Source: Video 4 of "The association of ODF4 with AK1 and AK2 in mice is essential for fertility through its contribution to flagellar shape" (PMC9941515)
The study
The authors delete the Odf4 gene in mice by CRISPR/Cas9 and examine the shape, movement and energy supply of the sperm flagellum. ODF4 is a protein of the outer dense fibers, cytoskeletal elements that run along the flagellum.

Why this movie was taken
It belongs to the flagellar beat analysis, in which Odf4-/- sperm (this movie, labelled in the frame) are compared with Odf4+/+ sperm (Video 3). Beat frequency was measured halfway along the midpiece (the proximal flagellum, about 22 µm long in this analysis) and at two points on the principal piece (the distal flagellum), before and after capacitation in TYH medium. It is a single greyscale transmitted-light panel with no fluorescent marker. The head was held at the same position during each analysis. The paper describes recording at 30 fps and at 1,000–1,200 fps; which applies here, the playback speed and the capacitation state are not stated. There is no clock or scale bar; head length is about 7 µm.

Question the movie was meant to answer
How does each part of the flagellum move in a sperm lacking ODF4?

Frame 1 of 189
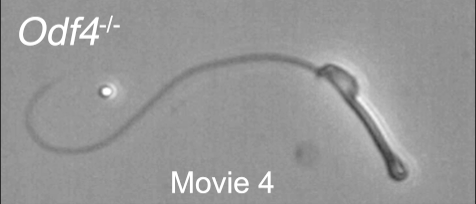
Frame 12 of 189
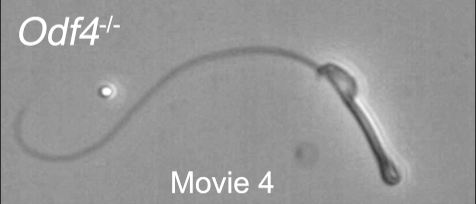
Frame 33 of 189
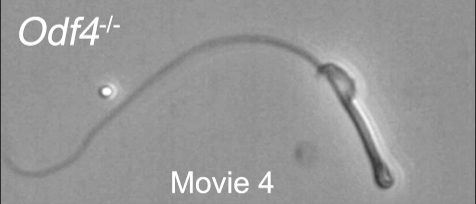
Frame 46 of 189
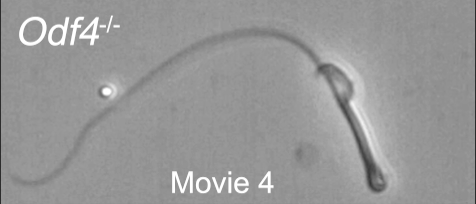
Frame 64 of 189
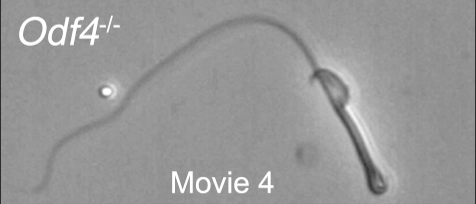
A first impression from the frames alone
Motility is split along one tail: the free principal piece carries full travelling bends while the folded midpiece swings as a nearly rigid lever. Seen: alternating bends travel tipward along the free tail throughout (compare frames 64, 105, 133 and 188). The shaft swings through roughly 50 degrees but changes its own shape by only about 10 degrees or less, with no clear travelling bend. Known: dynein along the axoneme needs ATP, and the midpiece carries the mitochondria. Inference: the distal tail still has enough ATP and working side-switching, although the proximal segment is almost immobile within itself. This could be a local motor or ATP-supply defect, or simply two limbs bound together and too stiff to bend. One cell cannot show that genotype is the cause.

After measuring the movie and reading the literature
Folded sperm tail: stiff front, beating rear
In one mouse sperm lacking ODF4, the folded front of the tail swings like a rod with the head while the free rear beats, as the paper itself reports, but the one other folded sperm measured, in Video 6, visibly changes the bend of its folded part.

The near-rigid folded front is seen in one of two Odf4-/- hairpin sperm that I measured, and its cause is untested here. The tests that would decide it, opening the fold in an intact cell or measuring local ATP, cannot be run on these movies.

In Video 4 the first reader saw the free rear tail beat while the folded front swung as a rod. That is real. One line followed from the fold to the free tail through 56 distinct images shows the shaft turning by 54 degrees while its own bend changes by 7.7 degrees, more than the noise of 0.6. Once drift and rotation are removed, the stretch from fold to just short of the hooked head tip keeps its shape to within 0.64 pixel; beyond the hook the tail sweeps by tens of pixels. Travelling bends begin there. The method detects a beating midpiece: in one wild-type sperm the front changes by up to 57 degrees per 40 pixels, though some later windows change by only 9-22.

The paper already reports this. Its abstract says the midpiece does not move and the principal piece does, and Fig. 6 plots zero midpiece frequency in 14 and 8 mutant sperm, citing this movie. It also offers both explanations, poor ATP handling and obstruction by the retained droplet.

I favour mechanical constraint, at about 60%. In this cell the still zone includes the limb beside the head, for which the paper gives no beat frequency. By length that limb is probably principal piece, which is inference. A straightened, reactivated Odf4-/- sperm bends along its front by eye, and bulk ATP is high. But detergent also removes droplet, membrane and AK1/AK2, and ATP is then added, so the fold is not isolated as cause, and an ATP delivery fault remains a serious rival.

Evidence against strict rigidity comes from Video 6: one folded Odf4-/- sperm bends and straightens its shaft between about 22 and 49 degrees over 16 frames, with its head in similar profile. The flexing may be active or passive, and roll is not fully excluded. In Video 4 shaft bend did not track free-tail bend, so passive drive is unproven, and the clip covers at most about one swing.

The finding belongs to the source paper. What is left is two single-cell notes: stillness that runs along the returning limb, and a folded shaft that can flex. Neighbours I opened are hairpin mutants (Slc22a14, Tex44, Ttc6) and the stiff but unfolded Spata33 midpiece.

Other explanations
1. Poor ATP/AK delivery in the midpiece, which the authors favour together with droplet obstruction: about 25% as main cause, possibly combined. For: AK1/AK2 reduced; rescue by added ATP fits it too. Against: bulk ATP is high; a midpiece-only shortage does not easily explain the still limb beside the head. Local ATP was not measured. 2. Intrinsic dynein/axoneme defect in the midpiece: about 5%; reported normal TEM and reactivation speak against. 3. Tethering to glass: low; the hook region moves 26 x 37 px and the fold tip 71 x 60 px. The free limb may nevertheless be pinned to the head at the hook. 4. Tracing insensitivity: unlikely for whole-shaft bending, but opposite bends or sliding between the two shaft limbs are unresolved. 5. Video 6 flexing as roll of a rigid curved shaft: head profile stays similar and length is 104-110 px, against but not excluded.

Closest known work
Nearest: PMC9941515 (opened), same movie, same finding, larger counts and both explanations. PMC8536318, Spata33/calcineurin (opened): inflexible midpiece with motile sperm of normal shape; no fold. PMC5095606, Slc22a14 (opened): 180-degree hairpins with retained droplets, only partly straightened by Triton; no segment bending found in passages read. PMC11094962, Tex44 (opened): 80% cauda hairpins. PMC10453820, Ttc6 (opened): hairpins and tethered waveforms with antihook shape. Left as new: only that the still zone includes the limb beside the head (1 cell), and that a folded shaft can flex (1 cell).

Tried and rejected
Raw thresholding merged head and tail, replaced by ridge marching. Scripts failed on a library argument; a wild-type trace stopped early and its value was not used, replaced by a check. Correlation of within-shaft bend with free-tail bend: -0.02, and head-versus-shaft bend with free tail: 0.21, so no coupling claimed. Some traces misfollowed the white bead, label or frame edge beyond the part measured. No frequencies calculated: frame rate and playback speed unknown. Not run: curvature measurement in Video 10, other Video 6 and Video 2 cells. Five literature searches only.

